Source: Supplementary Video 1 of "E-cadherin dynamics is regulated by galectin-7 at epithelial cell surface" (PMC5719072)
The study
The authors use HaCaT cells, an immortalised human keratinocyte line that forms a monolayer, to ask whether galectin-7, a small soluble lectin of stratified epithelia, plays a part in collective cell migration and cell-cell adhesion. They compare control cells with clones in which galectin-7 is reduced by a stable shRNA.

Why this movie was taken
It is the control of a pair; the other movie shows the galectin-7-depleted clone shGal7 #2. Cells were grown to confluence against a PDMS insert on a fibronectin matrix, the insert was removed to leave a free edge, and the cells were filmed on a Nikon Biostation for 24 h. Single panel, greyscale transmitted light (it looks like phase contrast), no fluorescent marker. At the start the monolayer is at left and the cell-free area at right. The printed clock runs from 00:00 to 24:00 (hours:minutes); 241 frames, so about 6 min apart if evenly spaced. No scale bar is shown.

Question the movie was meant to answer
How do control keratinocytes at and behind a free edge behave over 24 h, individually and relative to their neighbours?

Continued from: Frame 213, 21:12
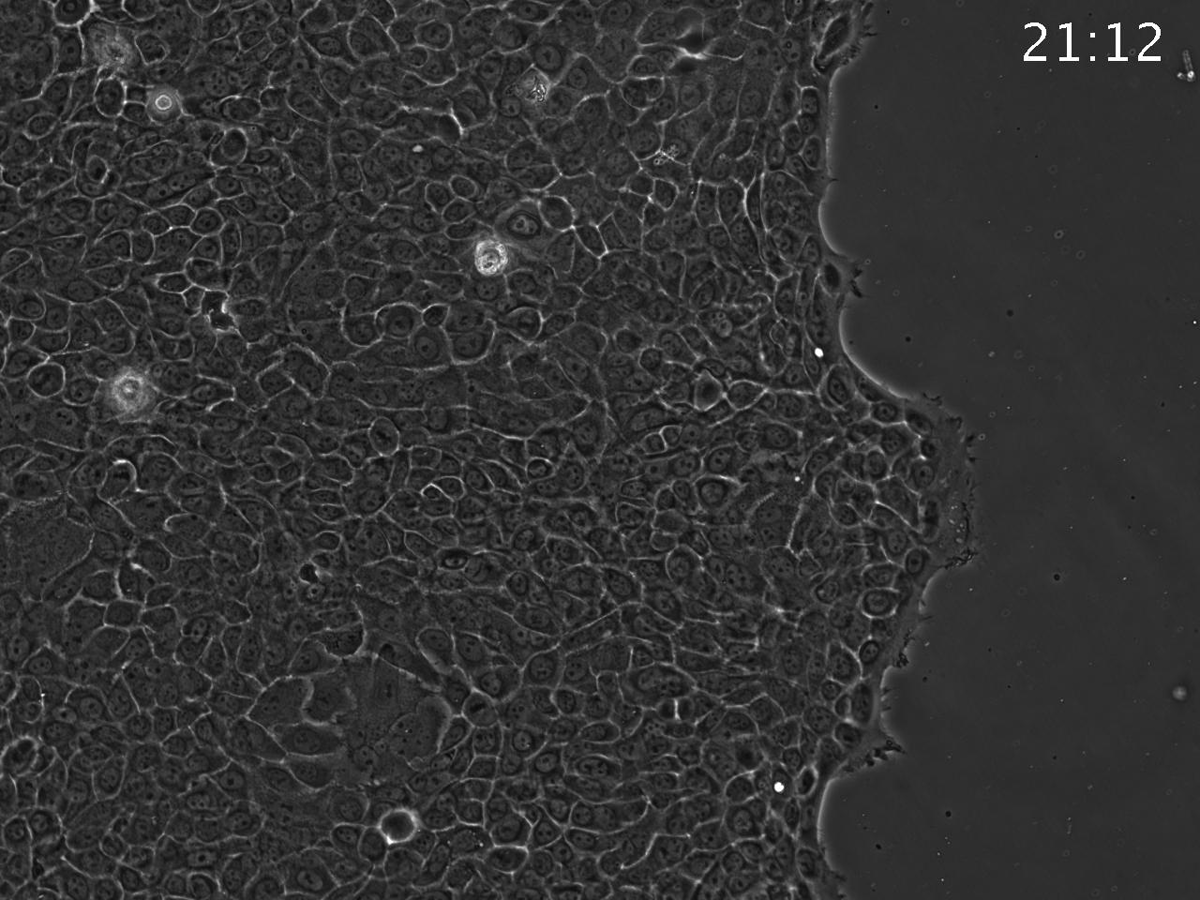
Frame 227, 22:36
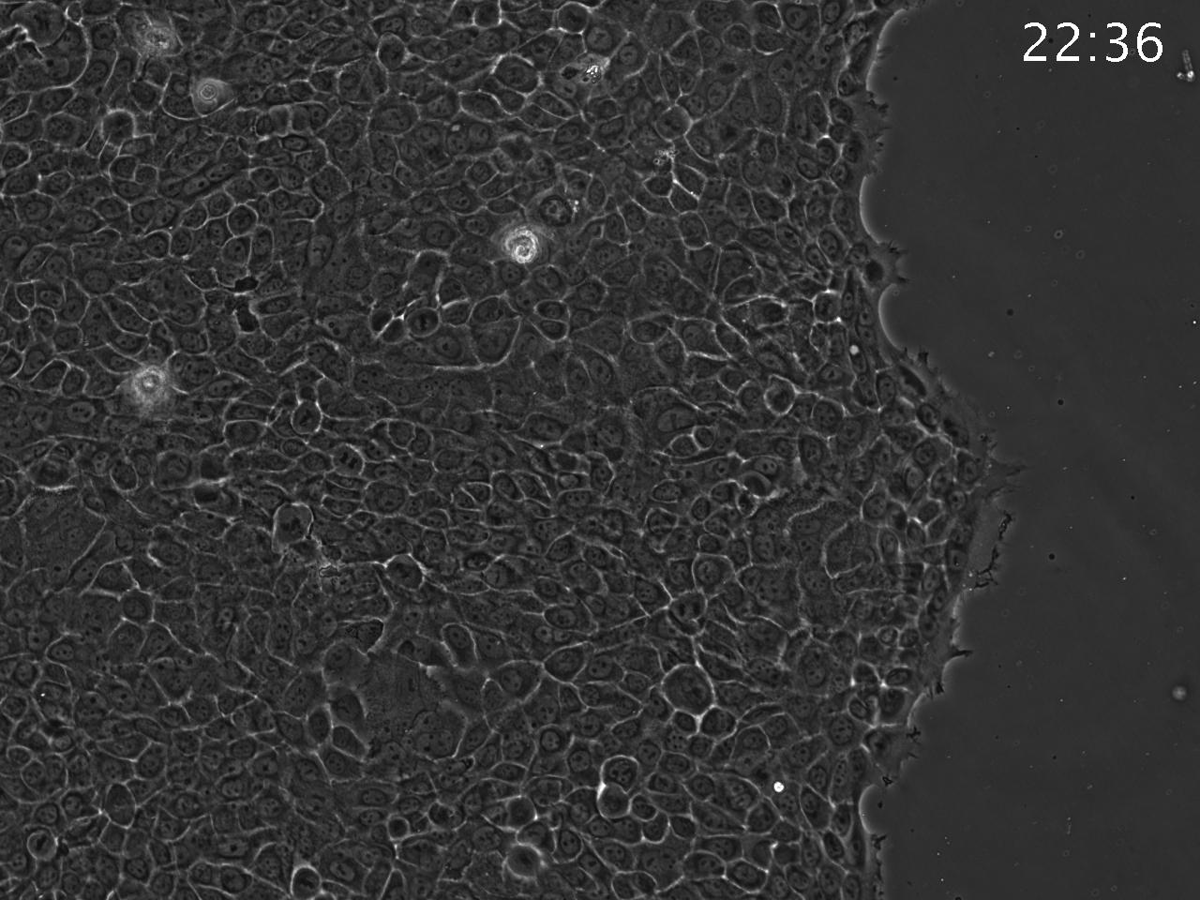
The sheet now advances with its upper rear fully engaged, the deep rows there moving almost as fast as the border. The border gains about one cell diameter or slightly more. The ring-shaped cell gains about one, and the smaller ring-like cell far behind it slightly more, while the bright body deeper down gains about half. A granular clump in the upper sheet, probably the one that lay fixed beneath it early on, now travels with the cells at least as far as the border, so cells have picked it up or hold it. The flattened gradient strengthens the case for local crawling or variable coupling over simple decay of edge traction.

Below the cusp, ruffles open along the large arc, leaving only a short smooth stretch. Its cells can therefore still protrude, whatever tension a cable supplies.

Two more divisions occur deep in the upper sheet: rounded cells show paired bars, probably separating chromosomes, by 21:42 and 22:24, and the second becomes a pair by 22:36. By contrast, two adjoining cells round and brighten around 21:54, then one collapses by 22:36, suggesting reversible contraction or volume loss.

The dark remnant farther back becomes two jagged patches and persists. Clearance there is slow, and tiny gaps are possible.

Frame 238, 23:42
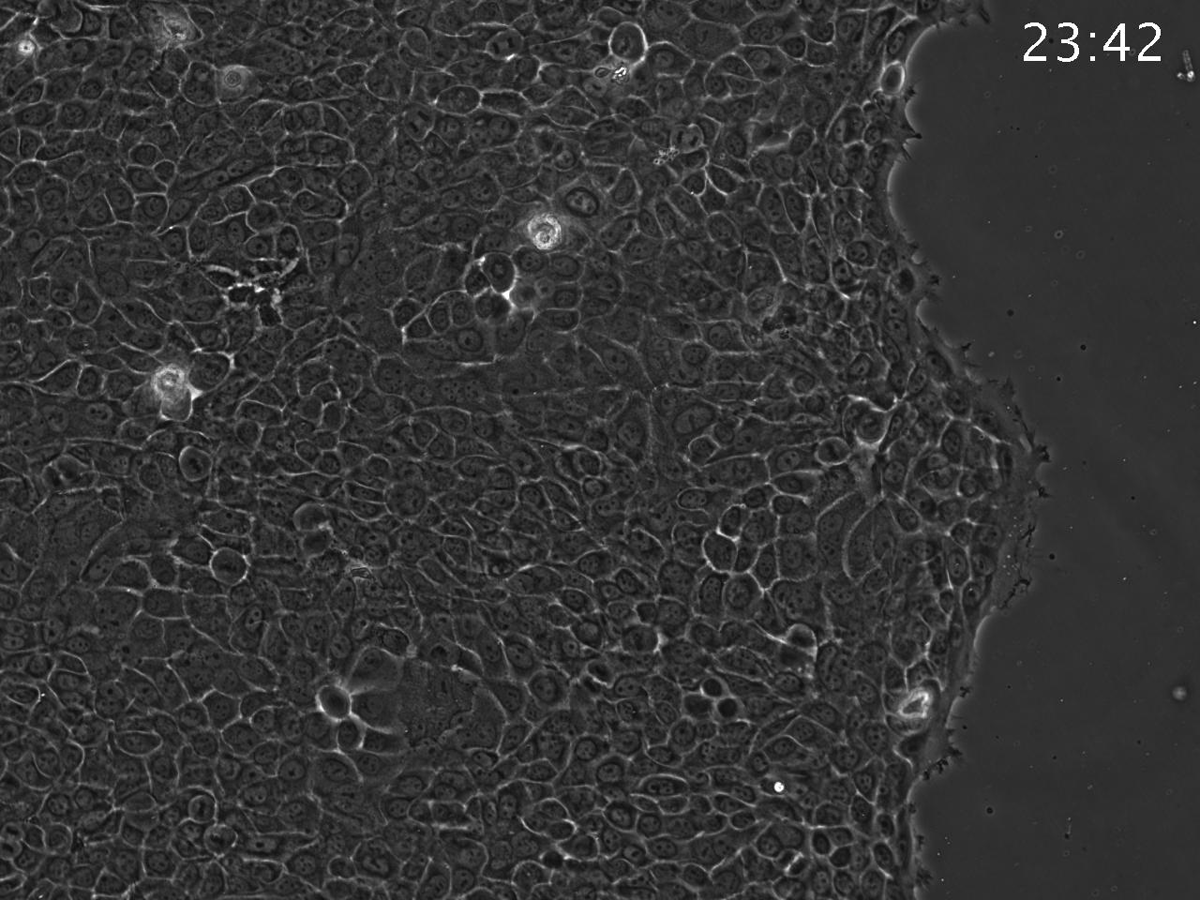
The sheet still migrates as a connected layer, and its deep cells now largely share the movement. The border gains about one cell diameter, slightly more at its lower end. The ring-shaped cell and the granular clump gain most of that, and the bright body deeper down roughly two-thirds. The large arc's smooth stretch largely fills with ruffles, so protrusion probably outcompetes cable tension there. The dark cusp cell still ends the smaller arc above it, which stays smooth and concave, so anchoring at the cusp may continue on that side.

Midway back, a round cell holds a metaphase-like bar until 22:48, shows paired bars by 23:00, then becomes two small cells, a clear division. Its neighbours later round together with bright corners, and cells beside the large flat cell and the deeper bright body do likewise by 23:30, suggesting contraction against held contacts.

At the jagged dark remnant, bright, branching borders appear abruptly by 23:30. Neighbours may be retracting around small gaps, or closing over debris. At the lower border, a cell rounds by 23:00 and becomes irregular by 23:42; mitosis or death is undecided.

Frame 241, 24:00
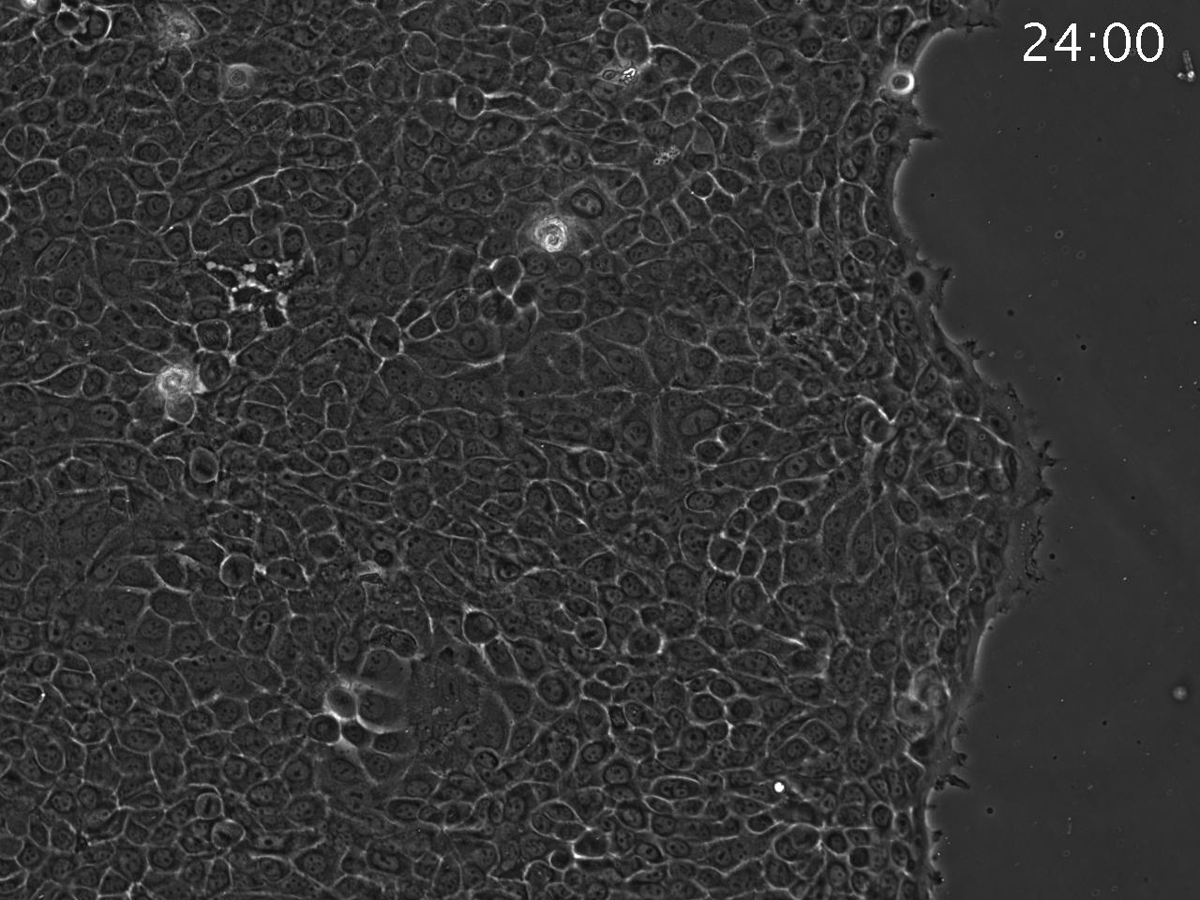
The sheet is still migrating as a connected layer when the recording ends. In these 18 minutes the border gains about a quarter of a cell diameter, while the ring-shaped cell, the granular clump and the deeper bright body gain nearly as much, so traction or crawling remains shared well behind the edge.

The irregular cell at the lower border loses its brightness by 23:54 and fades into a flat, lumpy patch without a daughter pair, making death or collapse likelier than mitosis. Nearby, a domed cell flattens into the sheet and a dark, rounded pair spreads into polygons. Other cells round abruptly, one with a faint bar that may be a metaphase plate. At the upper border an elongated cell becomes a bright sphere, either entering mitosis or losing adhesion.

Beaded bright borders and dark patches persist at the old dark remnant, so small gaps there remain possible. Elsewhere cells keep changing shape within visibly held contacts; galectin-7's contribution cannot be judged from this control alone.

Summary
HaCaT keratinocytes migrate as a connected sheet. Border cells extend lamellae onto fibronectin (probably Rac-driven), and cell-cell contacts probably transmit traction to rows behind. The confined sheet at 00:00 advanced slowly and unevenly, then almost stalled from about 02:00 to 05:00; by 05:18 some deep cells moved away from the edge while others moved toward it, so much motion cancelled out. From about 06:00 deep cells turned toward the edge, and by 08:18 the border was gaining nearly one cell diameter per hour, a pace it roughly kept, peaking between 14:00 and 15:00. By 15:30 the border had formed a ruffled shoulder and smooth concave arcs, perhaps tensed by actomyosin, but no long finger. From about 17:06 the border outran the deep rows; the upper deep cells caught its pace by 22:36. By 24:00 the border had gained roughly 18–22 cell diameters, and the largest arc had mostly filled with ruffles. Throughout, many cells rounded and divided, one apparently into three (13:00), while fewer died or collapsed, nearly always without visible gaps.

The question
The movie answers this partly. Control cells clearly behave collectively: lamellae lead, no cell detaches from the front, and deep rows travel too (00:00, 10:48 and 24:00). The ring-shaped cell, which may be a cell enclosed in another, covers nearly nine-tenths of the upper front's distance from 10:48 to 24:00. Coordination is imperfect: early flows oppose each other (05:18), and between 15:30 and 24:00 a deeper bright body gains only about half as much as the upper front. Individually, cells switch from crawling to mitotic rounding and back without leaving the sheet, but few cells were followed throughout. Continuous borders suggest adhesion but cannot measure junction strength, neighbour exchange or force. In the paired galectin-7-depleted movie the border gains about 0.7 times as much, but one pair of movies cannot assign the cause; replicates and rescue are needed.

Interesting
First, most of the abrupt rounding that can be followed ends in division, with a chromosome plate and a split roughly 45–60 minutes after rounding (15:42–16:30). The large cell that rounded by 11:36 took about 90 minutes, with a three-armed plate and three daughter bodies (12:42, 13:12). I am confident of the three masses; extra spindle poles are a guess. Tubulin, centrosome and DNA markers would test it. Neighbours of the large flat cell round and flatten without dividing (15:30, 16:12), so contraction or volume change also occurs.

Second, migration speeds up between about 06:00 and 08:18, as deep motion turns toward the edge. This could reflect unjamming or guidance by ERK waves, which spread from leader to follower cells in MDCK sheets (PMC8548211). The acceleration is fairly certain; the mechanism is a guess. Velocity mapping with an ERK sensor and inhibitor would test it, alongside blocked proliferation.

Third, dead or collapsing cells leave lasting remnants. One stays beside the ring-shaped cell from 11:06 to 24:00, and a jagged dark site has beaded bright borders at the end. Poor clearance is likely at the first; small gaps at the second are uncertain. A caspase reporter, membrane label and E-cadherin imaging would tell whether the barrier is breached.

